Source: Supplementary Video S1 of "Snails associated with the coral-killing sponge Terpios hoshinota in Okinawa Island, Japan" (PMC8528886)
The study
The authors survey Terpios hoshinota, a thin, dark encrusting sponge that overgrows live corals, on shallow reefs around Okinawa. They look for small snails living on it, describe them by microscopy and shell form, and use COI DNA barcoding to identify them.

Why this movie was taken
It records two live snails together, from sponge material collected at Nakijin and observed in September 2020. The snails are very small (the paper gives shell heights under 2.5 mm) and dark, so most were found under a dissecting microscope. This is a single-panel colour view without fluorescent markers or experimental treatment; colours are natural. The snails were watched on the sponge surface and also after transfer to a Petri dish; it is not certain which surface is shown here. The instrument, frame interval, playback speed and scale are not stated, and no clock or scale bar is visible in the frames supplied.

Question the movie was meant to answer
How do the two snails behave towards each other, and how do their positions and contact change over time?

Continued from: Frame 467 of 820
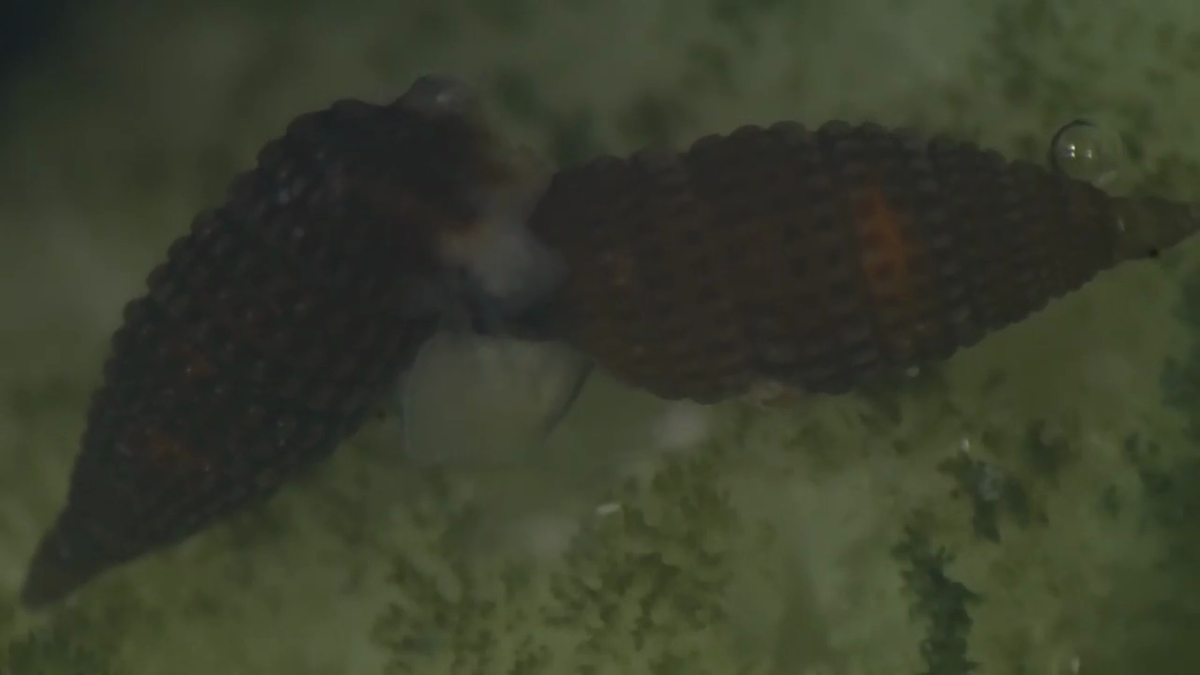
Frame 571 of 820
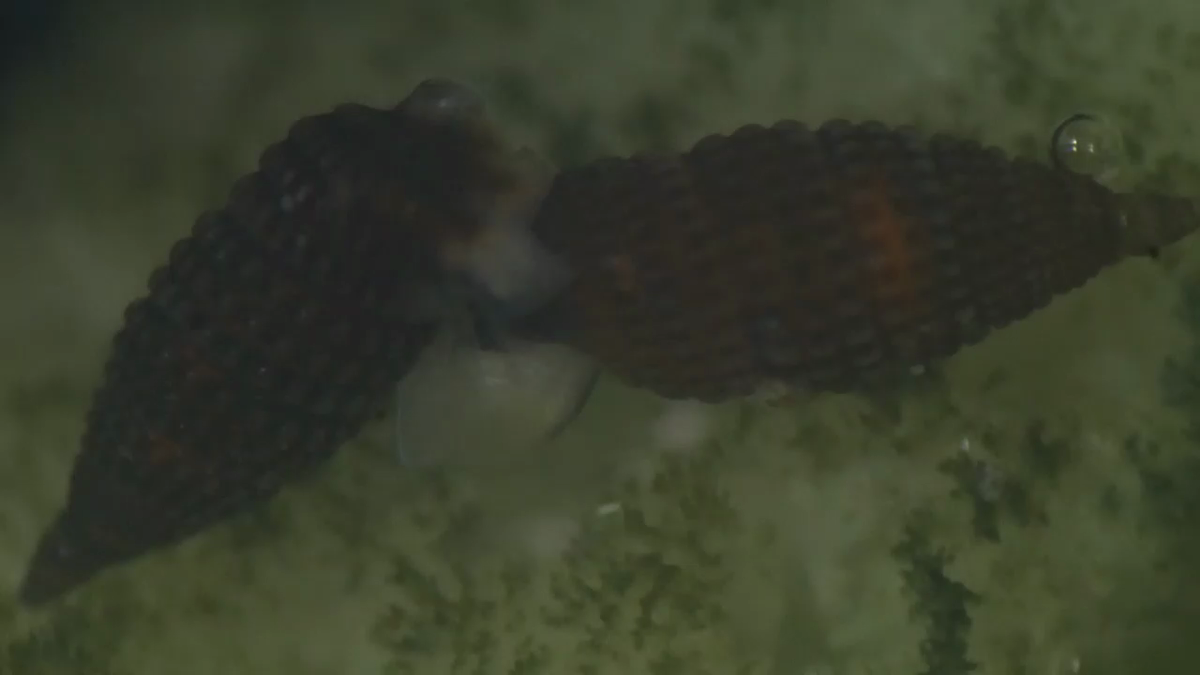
The snails keep their apertures joined, and for most of the interval the clearest activity is in the pale sheet between them, which changes its surface shape and spreads slightly. A small bright glint appears near its attached edge about a third of the way through and persists. By the end, its partner-facing rim bows outward and its opposite margin has edged toward the left-hand shell, both by only a fraction of a bead-row. If this is the left-hand snail's foot, its muscle is probably relaxing while internal fluid pressure rounds the sole; a tilt toward the light could also produce the glint.

Late in the interval, the dark lobe and the pale fold beside it also shift, so soft tissue at the base of the sheet is still flexing. Both shells, quiet until then, begin to move: the beads near each aperture slide toward the sheet's side by about a quarter of a bead-row, while the left-hand outline shifts less, as if that shell is starting to roll about its long axis. Neither snail withdraws. The prolonged hold suits mating or inspection, but no transfer organ is visible and entanglement remains possible.

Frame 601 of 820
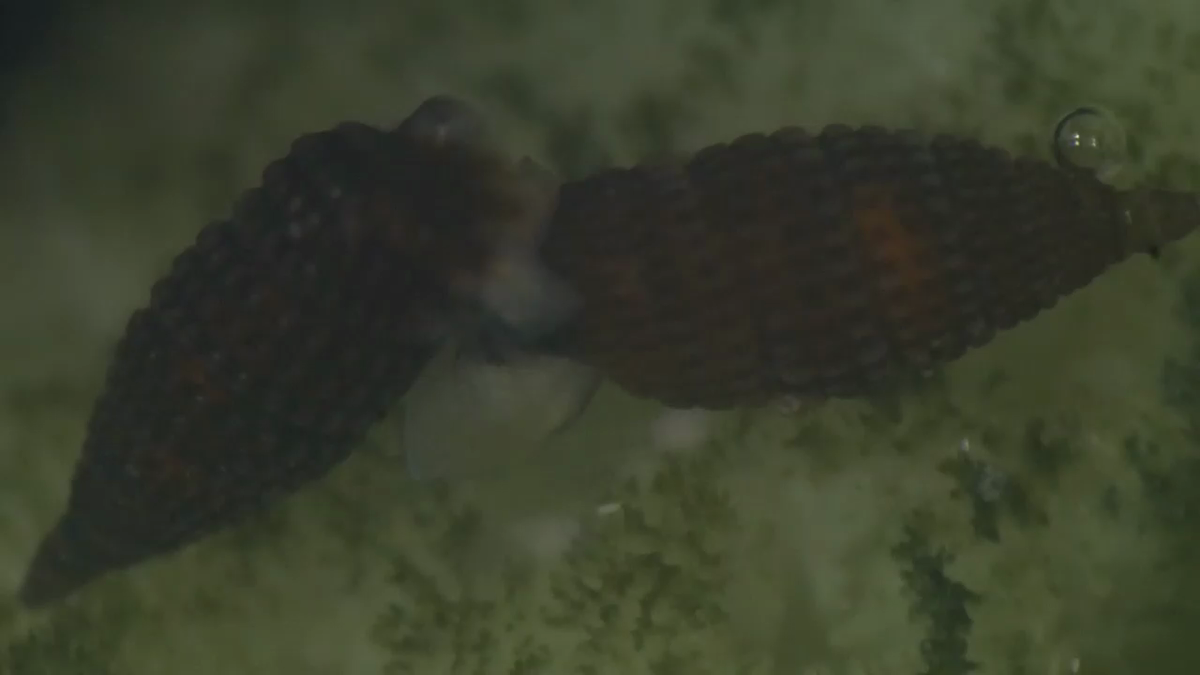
The left-hand snail begins the strongest whole-shell movement so far, and its partner moves with it while their contact holds. After a quiet start, its apertural end swings steadily toward the pale sheet's side and toward the partner by about half a bead-row's width, while its spire tip stays almost still. Its beads travel farther than its outline, so the shell is also rolling about its long axis, by only a few degrees. The right-hand shell's apertural end shifts the same way by about a third of a bead-row, and its beads too slide across the shell toward the sheet's side, by about half a bead-row beyond the outline. Both shells therefore seem to twist in the same sense, as two bodies joined end to end would if one turned the other. The twist probably comes from foot or columellar muscle; the larger swing suggests that the left-hand animal leads, although a pull from the partner is not excluded.

The sheet travels partly with them, becomes fainter and loses its glint, so it probably thins or tilts; its curved rim stands out against it. The dark lobe shortens and broadens as the base tissue flexes. Neither snail withdraws, and no transfer organ is visible, so active repositioning does not settle between mating, inspection and entanglement.

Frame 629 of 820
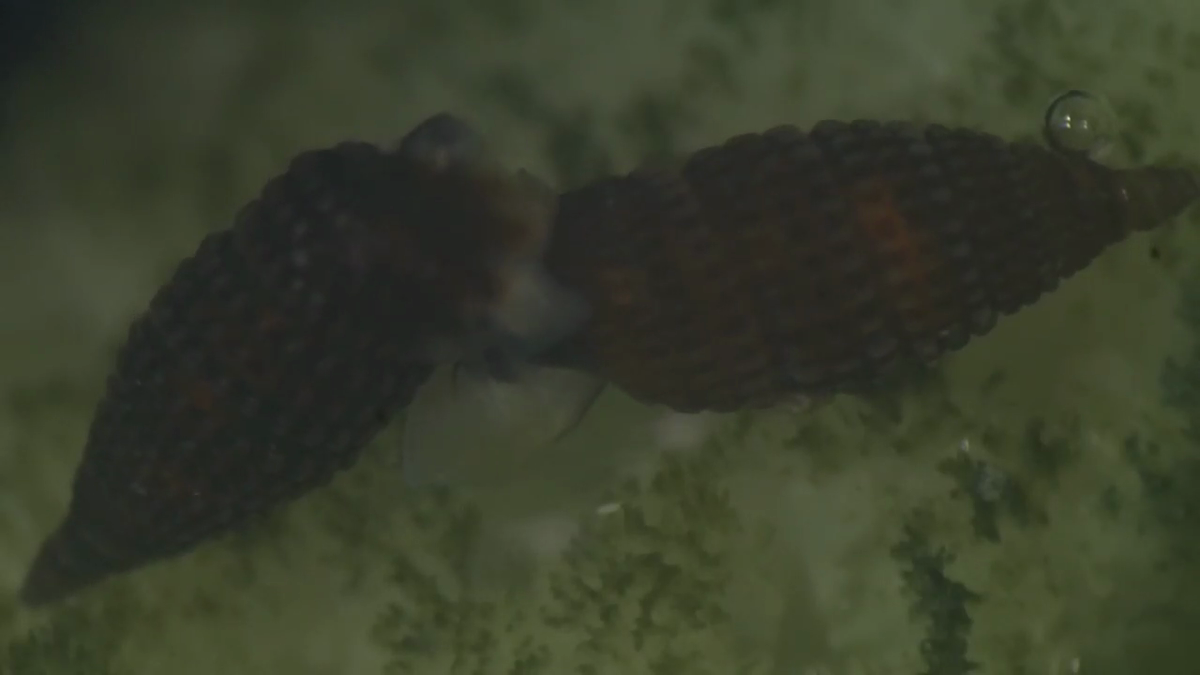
The left-hand snail keeps swinging and rolling its shell toward the pale sheet's side, and the right-hand snail now turns its shell as well. The left shell's apertural end moves by about half a bead-row's width while its spire tip stays put, and its beads slide about as far again across the outline, a roll of roughly 8 degrees about its long axis. The right shell's spire rises by about half a bead-row, mostly in the second half, while its apertural end dips only slightly. The bend between the two shells therefore opens toward a straighter line.

The right-hand snail turns about a point near its aperture and moves its spire much farther, so being dragged at the contact cannot easily explain all of it. Columellar or foot tension of its own probably contributes, perhaps in response to its partner's pull.

The pale sheet shifts much less than the left shell, as a foot gripping while its shell is twisted over it might. The bridging tissue stays extended and neither snail withdraws, but no transfer organ is visible.

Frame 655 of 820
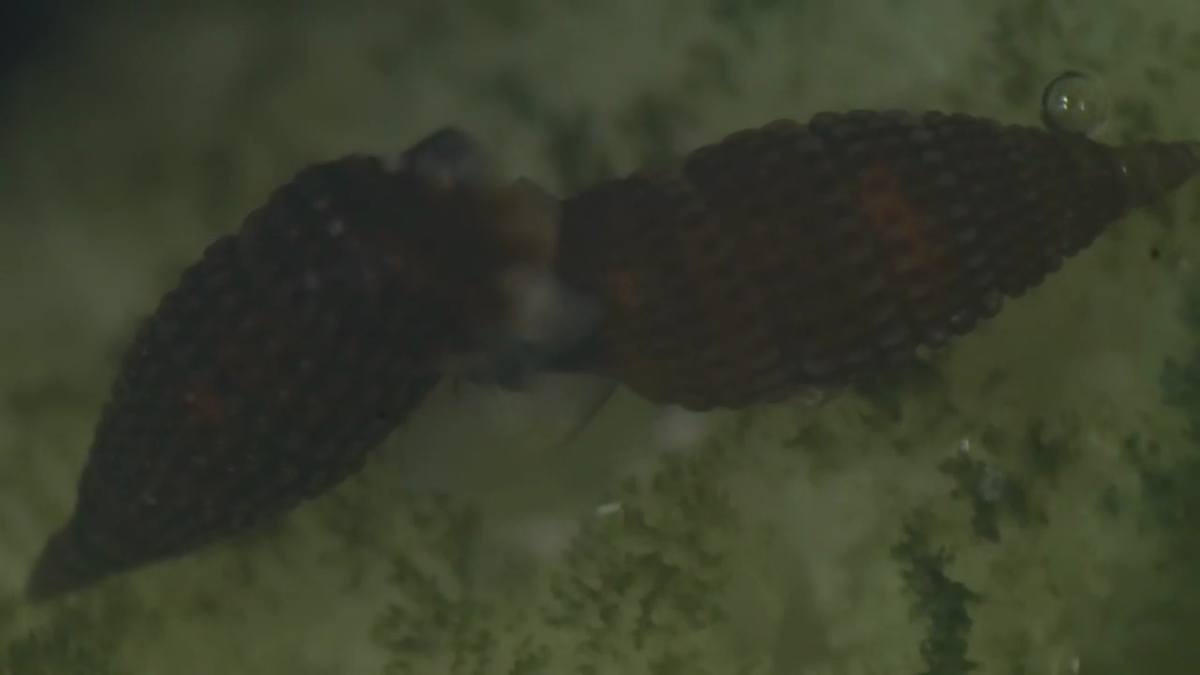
The right-hand snail turns its shell further while both animals keep their aperture contact. Its spire rises by about half to two-thirds of a bead-row's width, somewhat faster in the second half, carrying along the bubble clinging to it. Its apertural end stays nearly in place, so columellar or foot tension near the contact is probably still levering the shell.

The left-hand snail continues its earlier movement at much the same pace. Its apertural end swings about half a bead-row farther and its shell rolls on about its long axis by roughly 6 degrees, bringing a different face of the last whorl into view. Its spire tip, previously almost still, now edges toward its partner, so the shell is beginning to be drawn along as well as turned. Together these movements bring the two shells closer to one line.

The pale sheet's curved rim and the bridging tissue shift slightly toward the right-hand snail, following the left shell, which supports their belonging to that animal. The sheet keeps fading against the substrate. Neither snail withdraws. This alignment could reflect mating posture, mutual pulling or an attempt to come free; no transfer organ is visible.

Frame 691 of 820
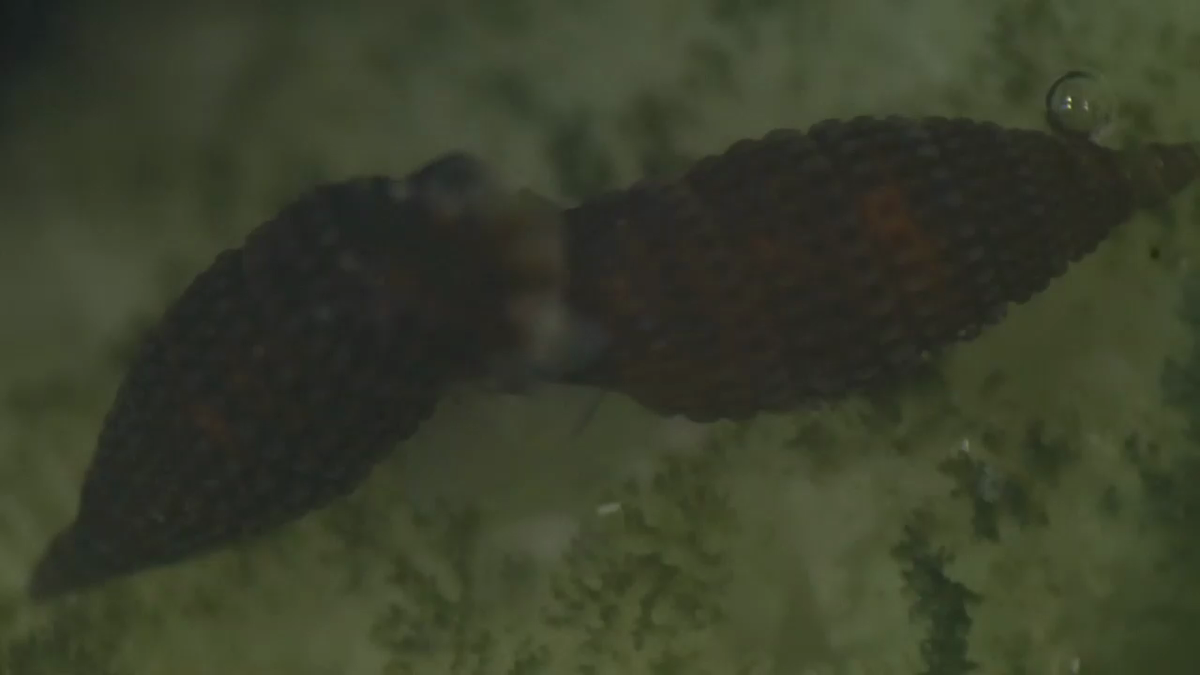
The left-hand snail carries the movement on, drawing its apertural end toward the pale sheet's side steadily through the interval, by a little under one bead-row's width. Its spire tip barely shifts, so the shell is mostly pivoting again, and it also rolls several degrees more about its long axis, probably under foot or columellar muscle tension. The right-hand snail raises its spire only slightly farther, then begins to let it down, ending almost level. Its apertural end sinks with its partner's by less than half a bead-row, and its beads slide somewhat farther than its outline in the same sense as its partner's. Parallel sinking and twisting fit being carried at the contact better than the independent levering of the previous interval. The two shells end close to one line.

The pale sheet does not clearly travel with the shells, which advance over its base and leave less of its curved rim exposed and fainter; its opposite margin is still just visible. This again suits a foot that grips while the shell is twisted over it, although partial retraction or tilting would look similar. The bridging tissue moves with the apertures and stays extended. Neither snail withdraws, and no transfer organ is visible, so the purpose of the hold remains unsettled.

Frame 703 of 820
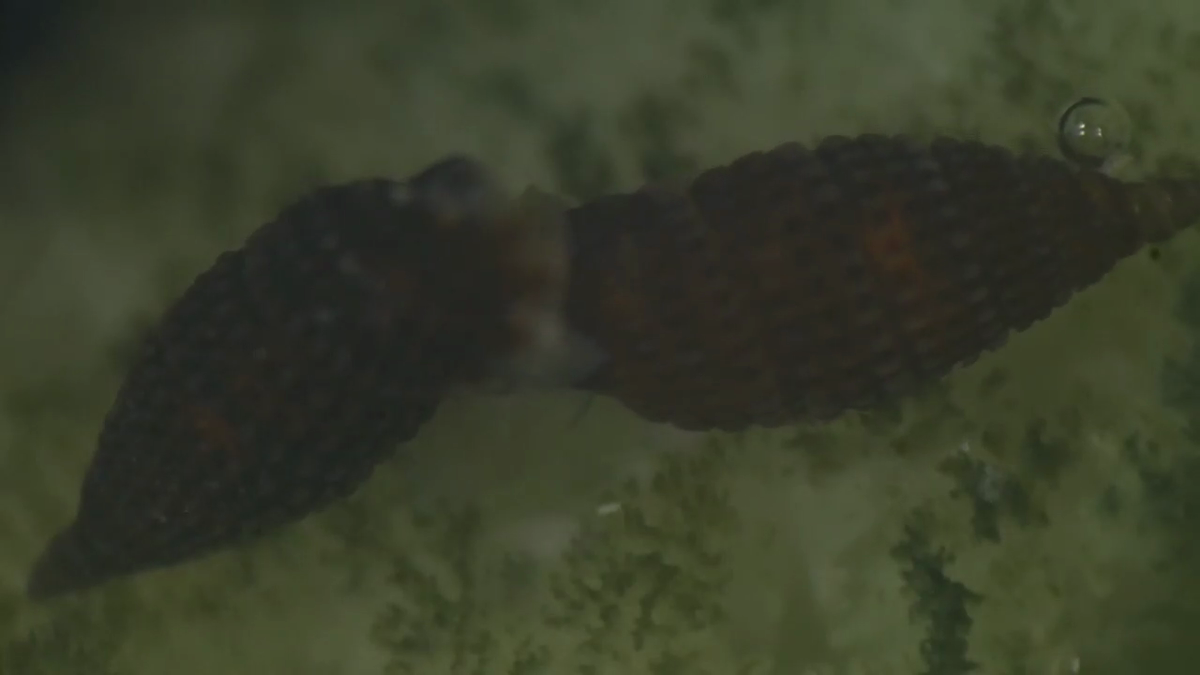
The right-hand snail reverses its earlier levering and lowers its spire by about one bead-row's width, gently at first and faster in the second half. The bubble clinging to its shell rides down with it, while the apertural end sinks only slightly. As before, the turn is centred near the contact, so columellar or foot tension that had held the spire up is probably easing; active pull in the opposite direction, or the shell settling under its own weight, would look similar.

The left-hand snail's apertural end advances only a fraction of a bead-row and its spire tip stays put, so its strong swing has nearly paused and cannot easily account for its partner's larger turn. The pair gives back some of its recent alignment, which argues against steady progress toward one final posture. Pale tissue still bridges the apertures and neither snail withdraws; repeated adjustment with contact maintained leaves mating, mutual pulling and entanglement open.

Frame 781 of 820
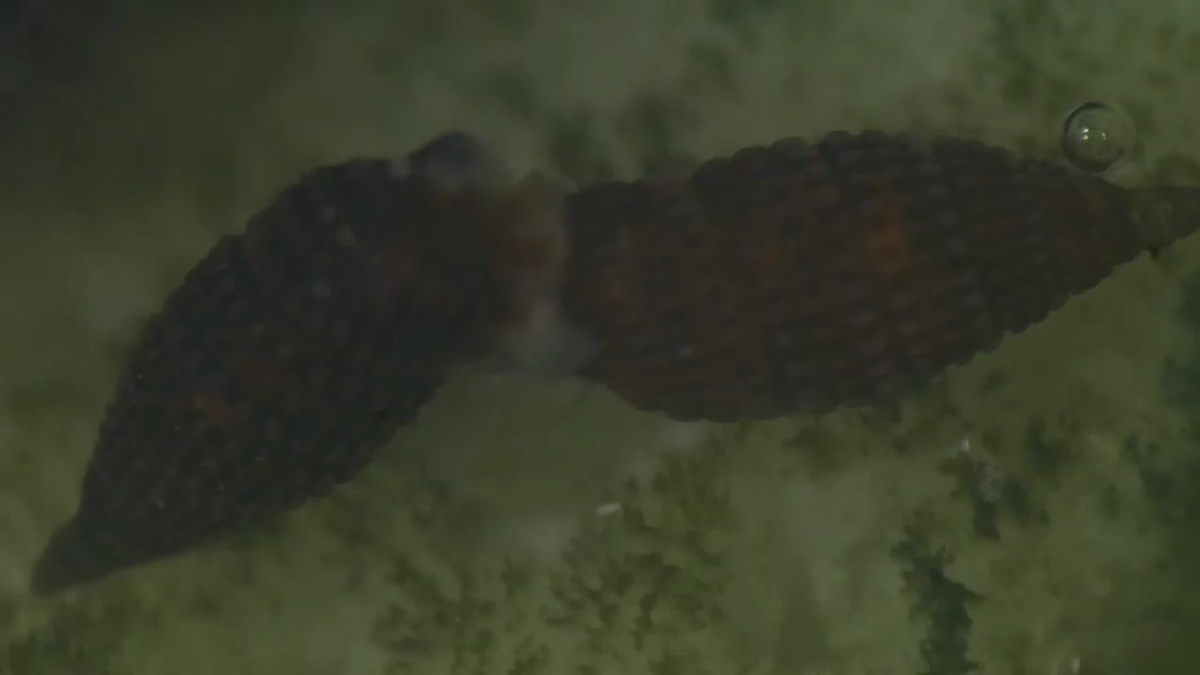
The left-hand snail reverses its long swing, drawing its apertural end back away from the pale sheet's side while keeping contact with its partner. It stays nearly still for about two-thirds of the interval, then moves by nearly one bead-row's width and rolls slightly back. Its spire tip shifts much less, so the shell again mainly pivots. A relaxing foot, or columellar tension applied in the other direction, could produce this return.

The right-hand snail lowers its spire slightly early on. Later its apertural end follows its partner by somewhat more than half as much, suggesting that it is carried at the contact. The bend between the shells deepens again.

A third animal visits during this time. A thin, whisker-like process appears beside the left-hand shell, followed within a few frames by a banded body, which rests there, moves its fine process and then leaves. Its speed, cross-banding and slender process suggest a small crustacean or worm, not a snail. The left-hand snail's return begins while the visitor is still resting, so a response to it is possible, but one coincidence cannot show that. Neither snail withdraws or breaks contact.

More of the pale, translucent area is exposed as the shells move off it, and a faint rounded margin shows that the sheet is still extended. This back-and-forth still does not distinguish mating from mutual pulling or entanglement.

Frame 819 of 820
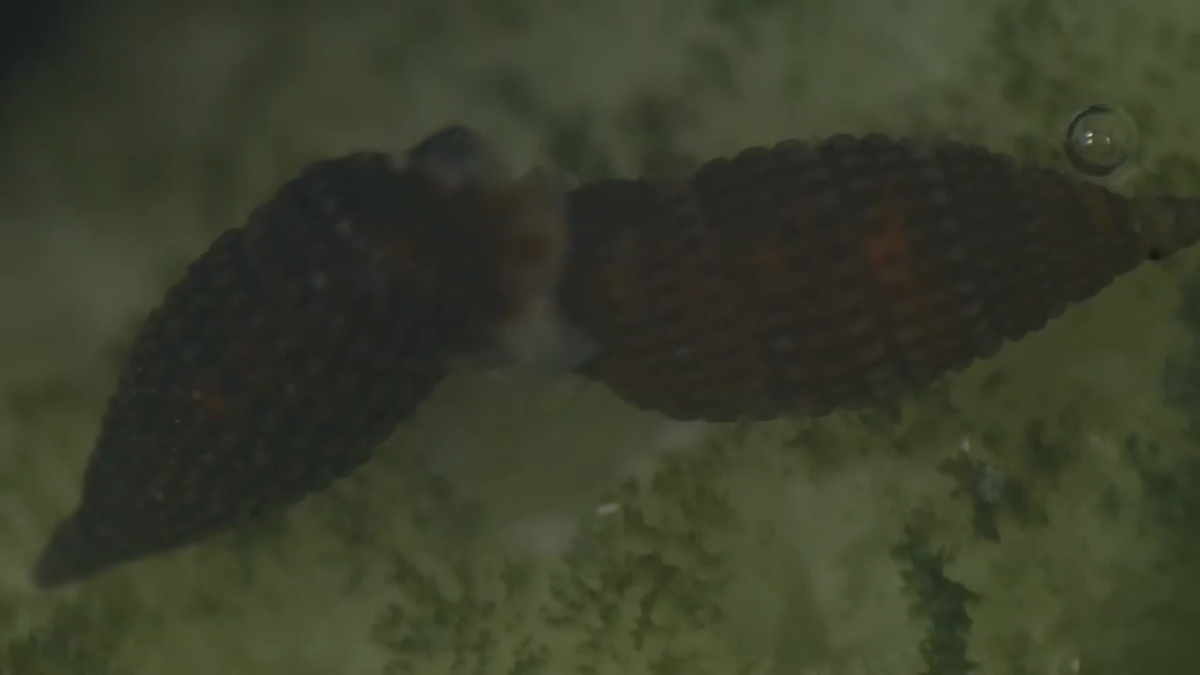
The snails finish the recording still joined, and the left-hand animal's return swing dwindles to a small shift. Both hold nearly still at first; late in the interval the left shell moves about a quarter of a bead-row farther from the pale sheet's side. Its spire tip now moves the same way, so the whole shell is probably being drawn along instead of pivoting, perhaps by slight foot or columellar tension. The right-hand snail's apertural end follows a little while its spire and clinging bubble sink by a similar amount. This opposite motion at its two ends suggests that its shell tips as the contact lifts, although its own muscle could contribute.

The pale sheet is faint, but its rounded margin keeps its place, and tissue still bridges the apertures. Over the movie, the pair never part, climb or withdraw, even while another small animal passes close by; they alternate pivots, rolls, reversals and rests around a persistent contact. That makes a passing touch unlikely and is compatible with mating, but no transfer organ was visible, so prolonged inspection, mutual pulling and entanglement are not excluded.

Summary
Each snail carries a rigid shell on soft tissue, so the foot and columellar muscle can tilt, swing or roll it while the aperture holds contact. The pair are already joined at frame 1 and remain so at frame 819. Until about frame 145 they mostly make small tilts: the left-hand shell rolls slightly at the start, and the right-hand spire dips and partly rises. From there to about frame 560 the shells change little, apart from a brief shared shift near 457–467, while the pale sheet, probably the left-hand snail's foot, narrows from both sides until about 353 and then spreads and flattens.

From about frame 571 to 691 the left-hand snail swings its apertural end by about two bead-rows and rolls its shell roughly 25 degrees about its long axis. The right-hand shell rolls a little in the same sense, and between about 601 and 675 that snail levers its spire up, bringing the shells closer to one line. The right-hand spire drops by about 711, and the left-hand swing partly reverses between about 757 and 781. The sheet is clear at frames 145 and 467 but faint from 655. Its rounded margin can still be made out to 819, so it probably thins or tilts instead of being fully withdrawn; shading by the shells adds to the fading. Pale tissue still bridges the apertures. Between about 705 and 785 a small banded animal with a thin, moving process comes close beside the left-hand shell, rests and leaves.

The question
The movie answers this partly. Frames 1, 145, 467, 655 and 819 clearly show sustained contact at the apertures, with neither snail leaving, climbing on the other or sealing itself in. Their positions change by rocking, pivoting and rolling: quietly in frames 145–560, more strongly in 571–711, then with partial reversal to 819. The left-hand snail makes the largest apertural swing and roll, whereas the right-hand snail mainly moves its spire, so both probably act, although pulling through the contact cannot be excluded. Why they stay together is not answered. Mating, inspection, mutual pulling and entanglement remain possible. The start and end of contact are not recorded, and without a timescale its duration is unknown.

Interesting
First, no transfer organ is visible, but this is weak evidence against mating. Members of a related sponge-feeding family in the same superfamily, Triphoroidea, lack a penis (PMC8360822), and the same may hold for cerithiopsids. Mating is plausible, with low to moderate confidence; sexing both animals and checking the female for fresh sperm by histology would test it.

Second, the left-hand shell twists over the sheet while the sheet hardly travels and fades (clear at 467, faint at 655). The foot may be gripping while columellar muscle turns the shell, with moderate confidence that soft tissue is involved; tilt, shading or focus could contribute. Filming from below through glass, with side lighting, would separate these.

Third, the shells alternate between moving together and separately. Near 571–601 both twist in the same sense, whereas by 703 the right-hand spire drops while the left-hand swing nearly pauses. This could reflect responses to a partner's pull, with low confidence. Tracking landmarks on both shells across many pairs, compared with single snails and gently tugged ones, would test for consistent response delays.

Fourth, the left-hand snail's return begins while the passing animal, probably a small crustacean or worm, is still beside its shell. A response to touch or water movement is possible, with low confidence from one event; repeated approaches would test it.

